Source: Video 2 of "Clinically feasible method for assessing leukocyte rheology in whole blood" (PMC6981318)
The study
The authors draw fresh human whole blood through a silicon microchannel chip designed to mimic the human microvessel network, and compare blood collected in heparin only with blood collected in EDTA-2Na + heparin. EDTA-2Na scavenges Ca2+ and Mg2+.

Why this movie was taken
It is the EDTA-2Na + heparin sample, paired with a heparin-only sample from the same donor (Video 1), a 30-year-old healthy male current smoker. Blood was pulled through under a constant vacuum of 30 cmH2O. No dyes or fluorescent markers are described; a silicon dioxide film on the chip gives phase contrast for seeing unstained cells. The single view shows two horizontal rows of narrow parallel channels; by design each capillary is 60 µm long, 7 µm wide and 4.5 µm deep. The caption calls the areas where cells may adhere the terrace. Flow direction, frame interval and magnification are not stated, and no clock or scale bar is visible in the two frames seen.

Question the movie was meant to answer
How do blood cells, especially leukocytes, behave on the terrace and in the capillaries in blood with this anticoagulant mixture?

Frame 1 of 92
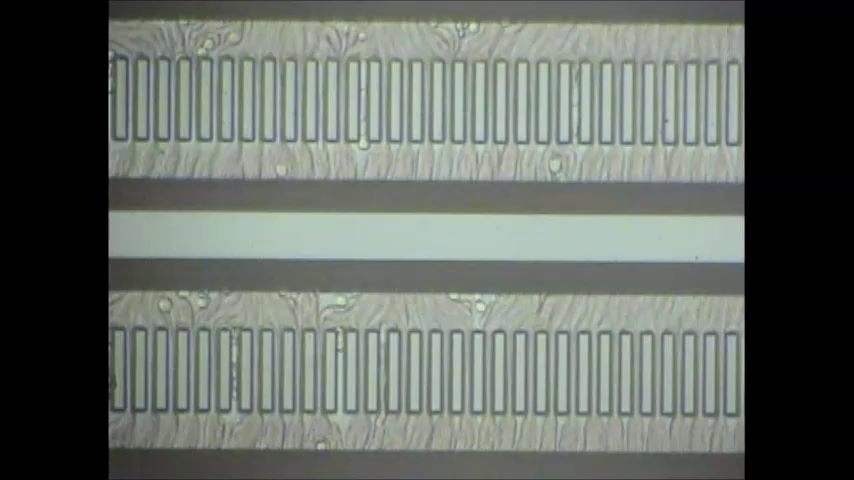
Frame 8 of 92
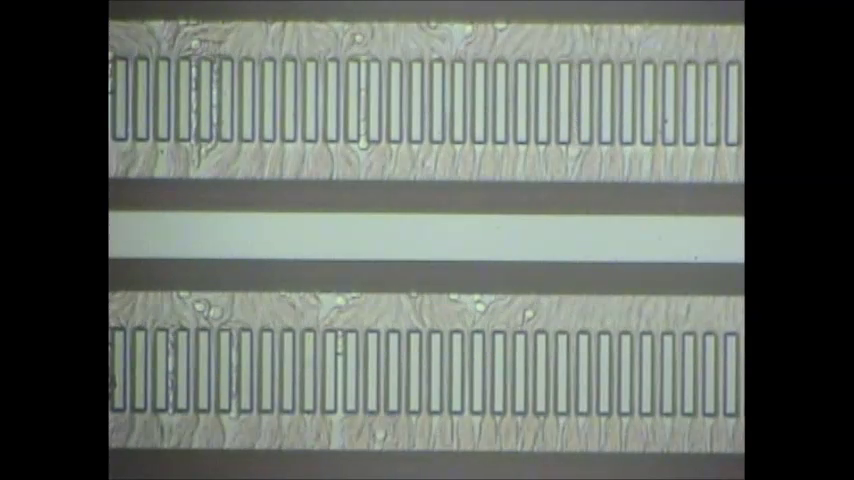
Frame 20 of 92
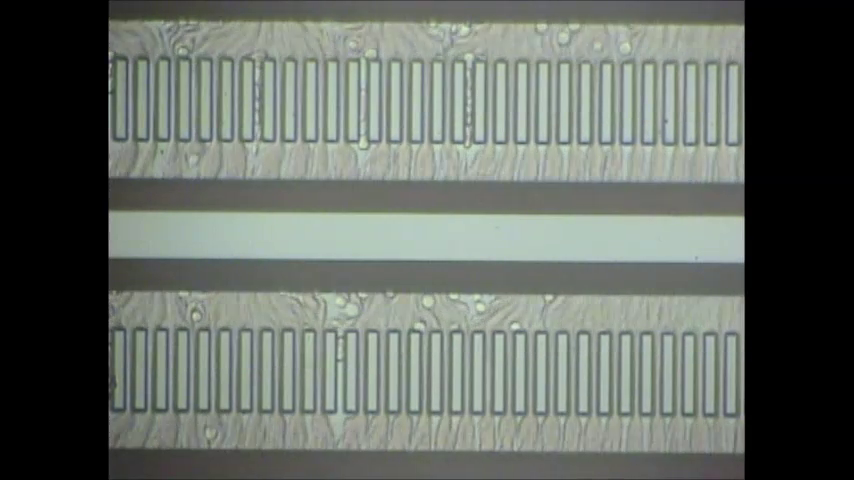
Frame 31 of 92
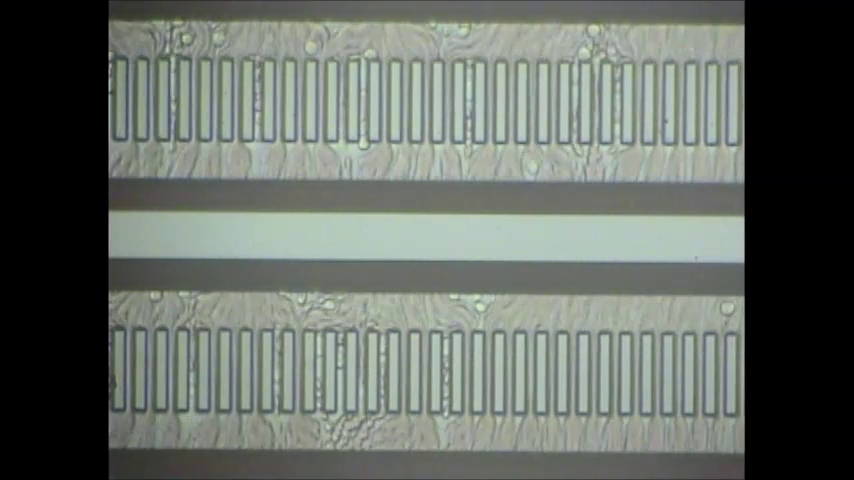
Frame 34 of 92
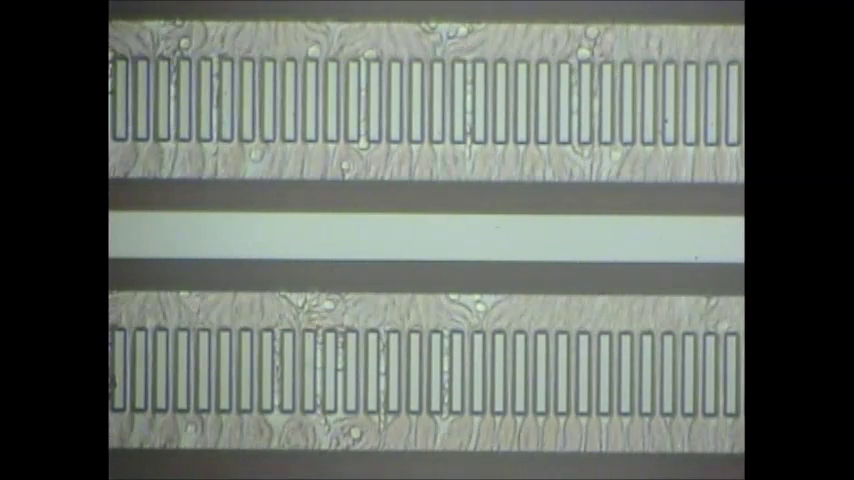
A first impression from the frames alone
A rounded cell already bulging from a capillary outlet is never released. Seen: a rounded body sits at and slightly beyond this outlet in every sampled frame, while other leukocytes bulge from outlets, detach and round up within a few to about fifteen frames. Established: once part of a squeezed cell is outside a constriction, cortical tension and the pressure drop should help pull the rest out. Inference: simple stiffness or slow deformation is therefore a weak explanation here. A tether, cation-independent adhesion, an aggregate anchored farther up the lumen or a fabrication defect is more likely. The notes left adhesion and trapping equal; the outlet position tips this towards something being held.

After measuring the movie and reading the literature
A stuck column of cells blocks one capillary
In 1 of 58 narrow channels the rounded cell peeping out of the exit is the front of a motionless, several-part column that blocks flow for the whole clip; stopped channels are common in the paper's other movie, so this looks like ordinary plugging of unknown cause.

No test of cause was possible: the cells are unlabelled, suction was constant, and no empty-chip image exists. What follows is one capillary of 58 in one movie.

The rounded body is real and stays put. In all 92 frames it caps the outlet of one upper-row capillary, its tip varying by 0.035 px like the chip walls. The lumen behind it changes no more than bare silicon, while the median capillary in that row changes about seven times more. Internal interfaces are slightly less steady, one shifting about 0.5 px, so sub-pixel creep is not excluded.

The stage-one description misses what lies behind the cap: a column about 43 um long in a 60 um channel, crossed by several dark interfaces. The front body looks like a leukocyte. The next segment could be a leukocyte or trapped plasma. The 22 um behind it matches the red-cell-filled terrace in colour. Upstream is clear, stagnant fluid. A leukocyte lingered at the inlet for about 70 frames, dipped in slightly, and moved away without entering.

This partly supports the inference that something is held farther up. It does not single out a tether, adhesion or a defect. The mechanical argument is weak: the cap projects only about 5 um and is barely wider than the lumen, and the terrace is drawn as shallow as the capillaries. Leaving relieves the sideways squeeze but not the flattening, so cortical tension should add only a few pascals (inference).

Comparisons make it ordinary. In the row below a similar-looking train creeps at 0.5-0.8 px per frame. In the same donor's heparin-only movie 25 of 58 capillaries are stopped or nearly so, although some creep and only 3 of 58 pass a strict test that this plug itself fails. At least 2 of 58 hold a body at the outlet throughout, against 1 of 58 here, so nothing is specific to EDTA.

The paper already says cells agglomerate in the capillaries, less with EDTA, without describing this plug. The nearest other opened paper, PMC6440629, counts percentage of channels obstructed on a related chip. What remains new is the description of one plug.

Best explanation, about 65%: a mixed train lodged by friction and/or adhesion. A seeding defect remains possible. The frame interval is unknown, so 'never released' covers only this clip. Cell labels, stepped suction and an after-wash image of this channel would decide.

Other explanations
None is excluded by a direct test.
1. Cation-independent adhesion of the front leukocyte to the wall (about 35% as a contributor, not exclusive). For: held in EDTA blood. Against: the whole column is still; no adhesive point seen. EDTA completeness not measured.
2. One stiff leukocyte alone (about 10%). Against: several interfaces and a colour change. Stiff members within a train are not excluded.
3. Membrane tether to an upstream anchor (about 5%). No strand seen at 0.7 um/px.
4. Platelet or platelet-leukocyte aggregate (about 10%). The bright spot at y about 92 could be one. Against: adjacent segment has red-cell colour; the paper reports no platelet aggregation with EDTA (Fig. 5b).
5. Chip defect or old debris, at least as the seed (about 15%). Against: cell-like cap, interfaces, colours, unbroken walls. For: present from frame 1, only 1 of 58 channels, no empty-chip image.
6. Codec freezing or drift (under 2%): neighbouring lumens update every frame.

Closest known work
Nearest opened besides the source: PMC6440629 (matching passages). MC-FAN channels 7 um wide, 4.5 um deep, 30 um long; percentage of microchannel obstruction and adherent white cells are readouts, with obstruction by platelet aggregation and white-cell adhesion. Same kind of event; differs in acetaldehyde treatment and shorter channels, and the passages read describe no plug structure over time.
PMC6981318 (opened, source): same chip and movies; capillary clumping stated, no single-capillary analysis.
PMC4711060 (matching passages): single leukocytes entering a 6 x 9 um channel at 160 Pa; neutrophils in ARDS serum never completed entry; warns that filter transit assays cannot separate stiffness from adhesion. Entrance, not exit.
PMC3603890 (not opened; search summary): simulated neutrophil passage through a rectangular constriction.
PMC8962364 (not opened; search summary): capillary stalling and leukocyte-endothelium interaction in mouse brain.
Left as new: only the description of one plug's segments, stillness and outlet position in EDTA blood.

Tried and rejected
Template matching of the outlet cap over upper-row capillaries: empty outlets score about 0.8, so run lengths above 0.75 mean nothing. Strict every-frame stall test: rejects even this plug (0 of 58 here, 3 of 58 in Video 1), probably because of single frames of brightness or compression change; the per-capillary median was used instead, which also counts creeping capillaries. Wide-window tip tracking in Video 1 jumped between rims and was repeated in a narrow window. The Video 1 body at x = 620 touches other terrace material and is not counted. An earlier statement that the state is much commoner without EDTA is withdrawn for outlet-held bodies (2 of 58 against 1 of 58); it holds only for stopped or slow capillaries in these two clips. Ten searches were allowed; the nine run found no paper on trains held at an outlet, which is weak evidence of absence.

